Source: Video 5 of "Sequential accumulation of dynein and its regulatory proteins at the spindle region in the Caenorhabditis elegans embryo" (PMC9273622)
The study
The authors film dynein and its regulators during spindle formation in the first mitosis, around nuclear envelope breakdown (NEBD), and measure where and when each one is found. NUD-2 is the worm NDEL1/NDE1.

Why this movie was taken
To dissect NUD-2 by region. Recombinant mCherry-tagged proteins made in E. coli were injected into adult gonads and taken up into embryos during oogenesis. Five image pairs, labelled Full (full length), CC (coiled-coil, 2–165 aa), IDR (disordered regions plus putative helix H, 166–293), CC-IDR1 (2–238) and CC-IDR1-H (2–276). Each pair is one embryo: left, apparently the injected protein; right, apparently tagged histone marking chromosomes (channels not stated for this movie). Spinning-disk confocal, single plane; anterior probably left, as in the matching figure. Frames normally 10 s apart; playback 100× real time; no clock. Clips differ in length, so some panels go blank before the end. Scale bars 10 µm.

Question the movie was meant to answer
How is each NUD-2 fragment distributed between cytoplasm and nuclear/spindle region over time, before and after NEBD, and does this differ between fragments?

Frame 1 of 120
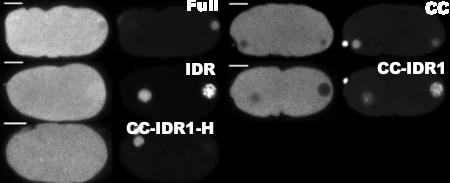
Each pair shows a one-cell C. elegans embryo before first mitosis, when the egg and sperm pronuclei are still apart and closed. Normally the pronuclei meet, centrosomes organise microtubules around them, and NEBD lets cytoplasmic proteins reach the chromosomes as the spindle forms. Dynein drives much of this, and NUD-2 is known to assist it by binding dynein and LIS1 through its coiled-coil. The experiment asks which NUD-2 regions control entry into the nucleus and accumulation in the nascent spindle region.

The embryos are at slightly different stages. Cortical ruffles in the Full embryo and an ingressing pseudocleavage furrow in CC-IDR1 show active actomyosin contraction. Lumpy histone signal in the posterior IDR and CC-IDR1 pronuclei shows chromosomes condensing.

The fragments already differ. CC and CC-IDR1 are kept out of the pronuclei, which appear as dark holes in the cytoplasmic signal; Full is dimmer at its posterior pronucleus. IDR leaves no such hole: it is only 5-8% dimmer than its surroundings at the oocyte pronucleus, while the sperm pronucleus sits in a zone about 10% brighter. It therefore probably enters intact nuclei, perhaps because it is small and lacks the dimerising coiled-coil, although organelle-poor cytoplasm around the sperm pronucleus could add to the brighter zone. CC-IDR1-H shows no measurable exclusion at its small anterior pronucleus. No fragment marks a spindle yet.

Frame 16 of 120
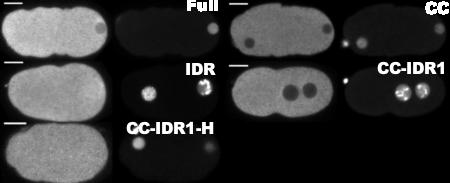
The CC-IDR1 embryo brings its pronuclei together. The oocyte pronucleus moves slowly at first, then crosses the pseudocleavage furrow and speeds toward the sperm pronucleus, which advances less, and by now they nearly touch. In this embryo type, dynein at the nuclear envelope and in the cytoplasm drives this pull along microtubules from the sperm centrosomes. Embryos lacking NUD-2 still migrate their pronuclei normally (PMC5818066), so migration does not test the fragment's function. The furrow relaxes as cortical contractility falls, and histone signal resolves into thick threads as chromosomes condense.

Both pronuclei still exclude CC-IDR1 sharply, holding it near 0.4 of cytoplasmic level, so their envelopes remain effective barriers. CC pronuclei grow, and their exclusion looks clearer, though focus may contribute. Full's posterior pronucleus also becomes more distinct but stays greyer than CC's, suggesting partial entry or out-of-focus cytoplasm.

IDR chromosomes condense further, yet neither pronucleus forms a dark hole; the oocyte pronucleus is only a few percent dimmer than its surroundings, supporting substantial entry before NEBD. CC-IDR1-H remains nearly uniform; its posterior pronucleus is only coming into focus.

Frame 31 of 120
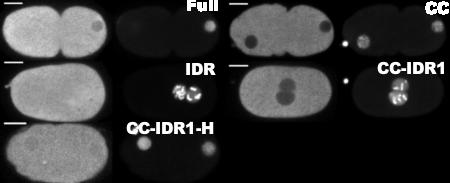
The IDR and CC-IDR1 embryos show two successive steps in positioning the future spindle. In IDR, the oocyte pronucleus runs quickly to the sperm pronucleus and they meet; chromosomes are now thick, separate rods. In CC-IDR1, the joined pair moves to the cell centre and turns from along the long axis to across it. In this embryo, dynein pulling on microtubules normally drives this rotation, aligning the unseen centrosomes with the long axis.

The envelopes still limit access. CC-IDR1 remains excluded, although its pronuclei look greyer, the sperm-derived one more so, perhaps from early leakage or focus. IDR shows no holes after meeting: the slight deficit at the oocyte pronucleus is gone, and the brighter zone follows the sperm pronucleus inward, though broad and off-centre by a micron or two, so modest nuclear enrichment is possible but not certain.

Full and CC are earlier: actomyosin deepens their pseudocleavage furrows. CC pronuclei swell and stay darkest; Full's remains only moderately dim. In CC-IDR1-H, weak exclusion now emerges at both pronuclei as two faint dark discs, the anterior about 5% below cytoplasm, perhaps because the growing pronuclei now fill the optical section.

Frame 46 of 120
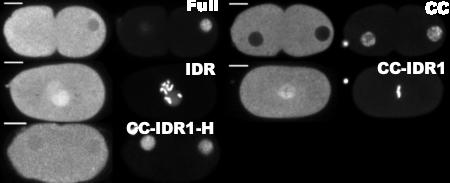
CC-IDR1 goes from excluded to concentrated as its embryo breaks down the nuclear envelopes. The sperm-derived pronucleus fills about 10 s before the oocyte one, supporting the earlier hint of leakage; within about 30-40 s both pass cytoplasmic level, then reach about 1.7 times it. Free histone haze falls by half as the fragment crosses cytoplasmic level, so entry and envelope opening coincide. Simple mixing would only equalise the levels, but in other work inert dextrans and GFP also overshoot in the organelle-poor nuclear space (PMC11222656), so overshoot alone does not prove binding. Chromosomes congress and tighten into a metaphase plate, and the fragment's enrichment peaks early, then fades around the spindle.

IDR accumulates more gradually, over about 2 min, as its joined pronuclei move toward the centre and begin rotating. The posterior pronucleus brightens most while still holding a histone haze, so accumulation precedes complete breakdown and nuclear enrichment is clear. IDR lacks the coiled-coil, so the shared residues 166–238 may suffice, but CC must be compared after NEBD.

Full, CC and CC-IDR1-H remain before NEBD. CC pronuclei keep growing and excluding the fragment, while Full and CC hold deep pseudocleavage furrows.

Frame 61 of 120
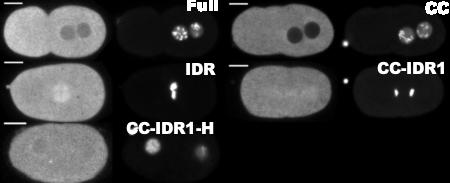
The IDR embryo completes NEBD and builds its spindle. Free histone haze leaves the posterior pronucleus first, the anterior one catches up in fragment level, and chromosomes congress from scattered rods toward the mid-plane, stacking into two masses across the long axis. IDR enrichment peaks at roughly 1.4–1.5 times cytoplasm around haze loss, then weakens while remaining above cytoplasm. The drop after envelope opening, which CC-IDR1 also showed, could mean binding that loosens as the spindle matures, or simply loss of the enclosed organelle-free space.

CC-IDR1 passes from metaphase into anaphase, presumably as separase cleaves cohesin, and its sister chromatids move about 8 µm apart within some 80 s. Its fragment had flanked a darker plate, so it occupied the spindle region rather than coating chromosomes; now it nearly matches cytoplasm.

In Full and CC, the oocyte pronuclei run to the sperm pronuclei within about 1–2 minutes; CC's furrow relaxes, while Full's persists. With both Full pronuclei in focus, their interiors at about 0.75 of cytoplasm beside CC's at 0.3 favour partial entry over blur, though neither enriches before NEBD. CC-IDR1-H remains early and weakly excluded.

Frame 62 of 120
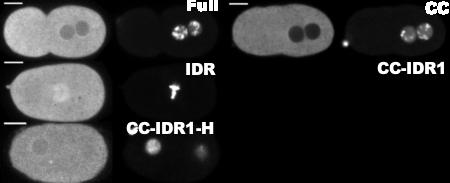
The CC embryo closes the last gap between its pronuclei over about 10 s. The oocyte pronucleus moves roughly a micron and now abuts the sperm pronucleus, probably drawn in by dynein along astral microtubules. Both still exclude CC strongly, so contact does not open their envelopes, and CC's behaviour after NEBD remains untested.

IDR chromosomes shift from a stacked pair of masses into an irregular T, so congression is still under way. Microtubules are probably still pulling stragglers into line. IDR stays above cytoplasm level around them, and any further fading is too small to judge from one step.

The CC-IDR1 record has ended in late anaphase, with chromatids about 8 µm apart, shallow furrows just starting on both sides near mid-cell, and only a faint residual haze along the spindle, so this movie cannot show whether the fragment later re-enters daughter nuclei. Full is essentially unchanged, with grey, partly excluding pronuclei. CC-IDR1-H's anterior pronucleus is slightly clearer, consistent with weak exclusion, though focus may contribute.

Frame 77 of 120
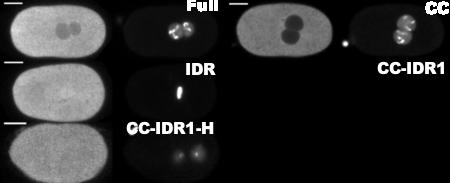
Dynein-dependent positioning now dominates in CC: its joined pronuclei move to the cell centre and turn from the long axis to across it in about 2.5 minutes, probably as dynein pulls on astral microtubules. Chromosomes condense further, yet CC stays sharply excluded at about a third of cytoplasmic level, so the envelopes survive the whole manoeuvre.

Full's pronuclei meet and start centring without completing rotation. Its pseudocleavage furrow relaxes as cortical contractility falls, while Full remains only partly excluded, steady near 0.75 of cytoplasm.

IDR finishes congression. One chromosome mass briefly separates from the plate, rejoins, and by about 100 s all align in a tight metaphase plate, which then holds, probably awaiting checkpoint release. IDR fades to a weak haze around it as the spindle matures.

In CC-IDR1-H, chromosomes condense while the oocyte pronucleus creeps posteriorly, then jumps about 6 µm within 30 s. Both pronuclei are now out of focus, so the lost dark disc does not show entry.

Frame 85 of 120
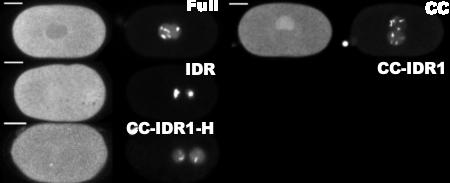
CC now passes its key test: as the first of its paired pronuclei, the sperm-derived one, becomes permeable, the coiled-coil fragment enters and climbs above cytoplasmic level. That pronucleus lightens over about 50–60 s, matches cytoplasm when half its free histone haze is gone, then overshoots; its partner follows about 20 s behind, going from dark to nearly equal in the last 30 s. Because CC lacks residues 166–238, that stretch cannot be the sole source of enrichment. Each half may bind partners, or the organelle-poor spindle space may hold more soluble protein. Intact envelopes, however, keep CC out far better than IDR.

The IDR embryo enters anaphase: its plate thickens, splits, and chromatids separate to nearly 8 µm within roughly 40 s, probably driven by spindle elongation. IDR does not concentrate on them.

Full's pair reaches the cell centre still lined up along the long axis, and its partial exclusion begins to weaken. In CC-IDR1-H the pronuclei stay side by side with little further approach, too far from focus to judge any gap; their chromosomes sharpen without dark discs appearing, making near-equal entry more plausible.

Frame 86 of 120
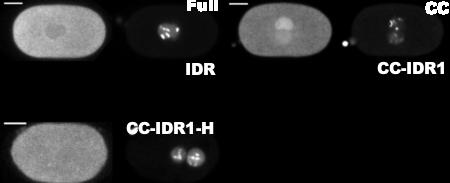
CC fills the second pronucleus as well, as NEBD spreads through the pair. Within about 10 s the lagging, oocyte-derived pronucleus goes from equal to cytoplasm to about 1.25 times it, while the sperm-derived leader brightens further and stays ahead. The leader has also lost more of its free histone haze, so the two envelopes apparently become permeable in sequence, with CC entering as histone escapes. Both overshoot cytoplasm, so the enrichment is not peculiar to one pronucleus. This strengthens the case that the coiled-coil half is sufficient for it, but does not separate binding to a partner from a larger accessible volume in the organelle-poor nuclear space.

The CC-IDR1-H pronuclei come into focus and prove to be almost touching; their centres are no closer than 10 s before, so the approach was already complete. Their chromosomes and outlines are now sharp, yet the fragment shows at most a faint deficit there, so its near-equal level inside is real rather than a focus effect.

Full remains partly excluded from its centred pair. IDR's record has ended in anaphase, leaving its entry into daughter nuclei untested.

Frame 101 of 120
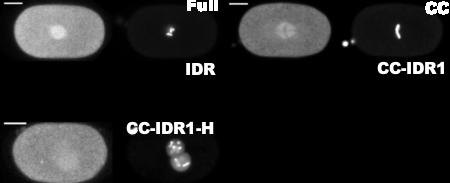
Full crosses its own test: as NEBD opens its centred pronuclei, full-length NUD-2 goes from partly excluded to level with cytoplasm in about 40 s, then clearly above it by 70 s, as free histone haze vanishes. Enrichment peaks near 100 s at about 1.5 times cytoplasm and shrinks slightly as chromosomes gather, suggesting only temporary concentration in the nascent spindle region. The two pronuclei never turn across the long axis in view; they overlap into one disc, probably turning through the focal plane, and chromosomes then line up across the long axis.

CC's second pronucleus catches up within 30 s, both reaching about 1.7 times cytoplasm. Its chromosomes form a plate by about 100 s while CC fades around it. A dark seam between the two filled compartments probably marks persisting membranes, as known in this embryo, while the plate itself excludes CC.

CC-IDR1-H pronuclei move centrally and rotate nearly across the long axis, probably through dynein. The posterior pronucleus becomes 10–20% brighter than cytoplasm while its histone haze stays full, so this fragment accumulates before full NEBD, as IDR did. Both contain residues 239–276, absent from CC and CC-IDR1, making that stretch a candidate; Full, which also contains it, passed cytoplasmic level only as its haze was falling.

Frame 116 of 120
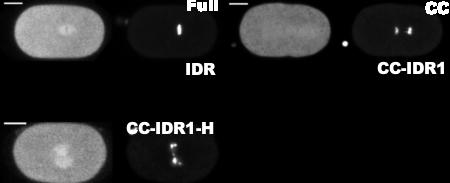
The CC-IDR1-H embryo opens its envelopes after finishing rotation. The fragment keeps building up in the posterior pronucleus while histone haze persists there; haze halves only about 2 min after the fragment first exceeded cytoplasm, strengthening the case for accumulation before full NEBD. Over the next 30 s the haze thins and the anterior pronucleus catches up; within another 40 s both reach about 1.35–1.4 times cytoplasm while chromosomes start congressing as two clusters.

Full's chromosomes tighten into a plate across the long axis. Its protein shrinks from a bright disc to a lens flanking the plate, then fades to a weak haze. The spindle shifts about 4–5 µm posteriorly, probably through stronger dynein-dependent cortical pulling at that end.

CC enters anaphase: sister chromatids reach about 7 µm apart within roughly 70 s, and the fragment falls nearly to cytoplasmic level.

All five proteins have now overshot cytoplasm around NEBD. That is partly a general property of the nuclear space: in the same study's dextran film, inert 40-, 70- and 150-kDa dextrans also overshoot, to about 1.3–1.4 times cytoplasm. Overshoot alone therefore does not show NUD-2-specific binding. Entry before NEBD distinguishes the fragments better.

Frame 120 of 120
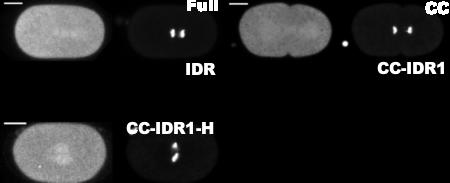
The Full embryo enters anaphase: its plate thickens, splits within about 10 s, and the sister chromatids are about 5 µm apart 10 s later, presumably after cohesin cleavage and then spindle elongation. Full-length NUD-2 drops from a lens around the plate to a faint streak along the spindle, so its enrichment fades as the other fragments' did.

CC begins cytokinesis. Its chromatids creep only to about 8 µm apart while a furrow deepens from both sides between them, slightly posterior of mid-cell, probably where spindle signals activate RhoA and actomyosin. Its fragment leaves only vague haze.

CC-IDR1-H chromosomes compact into two masses lined up across the long axis, not yet one plate. The fragment's peak has passed: its discs shrink and dim but stay above cytoplasm.

Recording stops before CC-IDR1-H reaches anaphase or any daughter nuclei refill. Across these single embryos, accumulation before full NEBD in IDR and CC-IDR1-H remains the clearest difference.

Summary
In the one-cell C. elegans embryo, the pronuclei meet, centre and rotate, probably pulled by dynein along microtubules. NEBD then opens the chromosome space to cytoplasmic proteins as the spindle forms. Five embryos pass through this at different times (about 20 min in all, assuming 10 s per frame). CC-IDR1 goes from exclusion (about 0.4 of cytoplasm) to 1.7-fold enrichment near 6 min, and fades through anaphase, which starts before 9 min. IDR is barely excluded; it accumulates gradually from about 6 min, peaks near NEBD at 8–8.5 min, and anaphase follows near 13.4 min. CC stays excluded (0.3) through rotation, crosses cytoplasm near 14 min, peaks at about 1.7-fold, enters anaphase at 18 min and is furrowing at 20. Full, partly excluded (0.75), crosses cytoplasm near 15 min, peaks at 1.5-fold at 16 and leaves a faint spindle streak by anaphase. CC-IDR1-H, at most 10% excluded, rises above cytoplasm from about 15.5 min, peaks near 18.5 and is fading, still before anaphase, when recording stops.

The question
Largely answered for these embryos. Before NEBD, CC and CC-IDR1 are strongly excluded (frames 1, 46, 77), Full partly (77, 86), CC-IDR1-H weakly (46), and IDR by only a few percent, at the early oocyte pronucleus (1). Timing separates them too. IDR and CC-IDR1-H build up one to two minutes or more before free histone haze halves (40–48; 93–108); CC, CC-IDR1 and Full pass cytoplasmic level only as the haze is halving (34, 84, 90). Early accumulation resembles tagged NUD-2, which enriches in pronuclei just before NEBD (PMC5818066). After NEBD all five exceed cytoplasm, then fall. Inert dextrans in the companion film reach 1.3–1.4-fold, so much of this is a property of the nuclear space; the higher CC, CC-IDR1 and perhaps Full peaks could reflect binding, but display scaling and single embryos leave that unproven.

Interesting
First, adding residues 239–276 to CC-IDR1 turns strong exclusion into near-equal entry and early accumulation, although the protein gets larger. Full and IDR also contain them, and Full, longer than CC, is less excluded. They may promote import or nuclear binding; IDR could also enter passively, being near the roughly 40-kDa pore limit. Moderate confidence; mutate that stretch, fuse it to CC, and measure several embryos per construct.

Second, the sperm-derived pronucleus fills first in all four embryos where order can be read, by 10–20 s in CC and CC-IDR1 and longer in IDR and CC-IDR1-H; 150-kDa dextran and tagged NUD-2 in companion films do the same. The lag therefore probably belongs to the envelopes, not the fragments. Pore disassembly starts near centrosomes (PMC10355831), which arrive with the sperm pronucleus. Fairly confident of the order, unsure of the cause; follow nucleoporins in embryos whose centrosomes are detached.

Third, CC's filled compartments keep different levels across a sharp boundary (frame 86), later a dark seam. Membranes between pronuclei probably still limit mixing after the outer envelopes leak. Moderate confidence; image a membrane marker and photobleach one compartment, asking whether signal crosses from its partner.

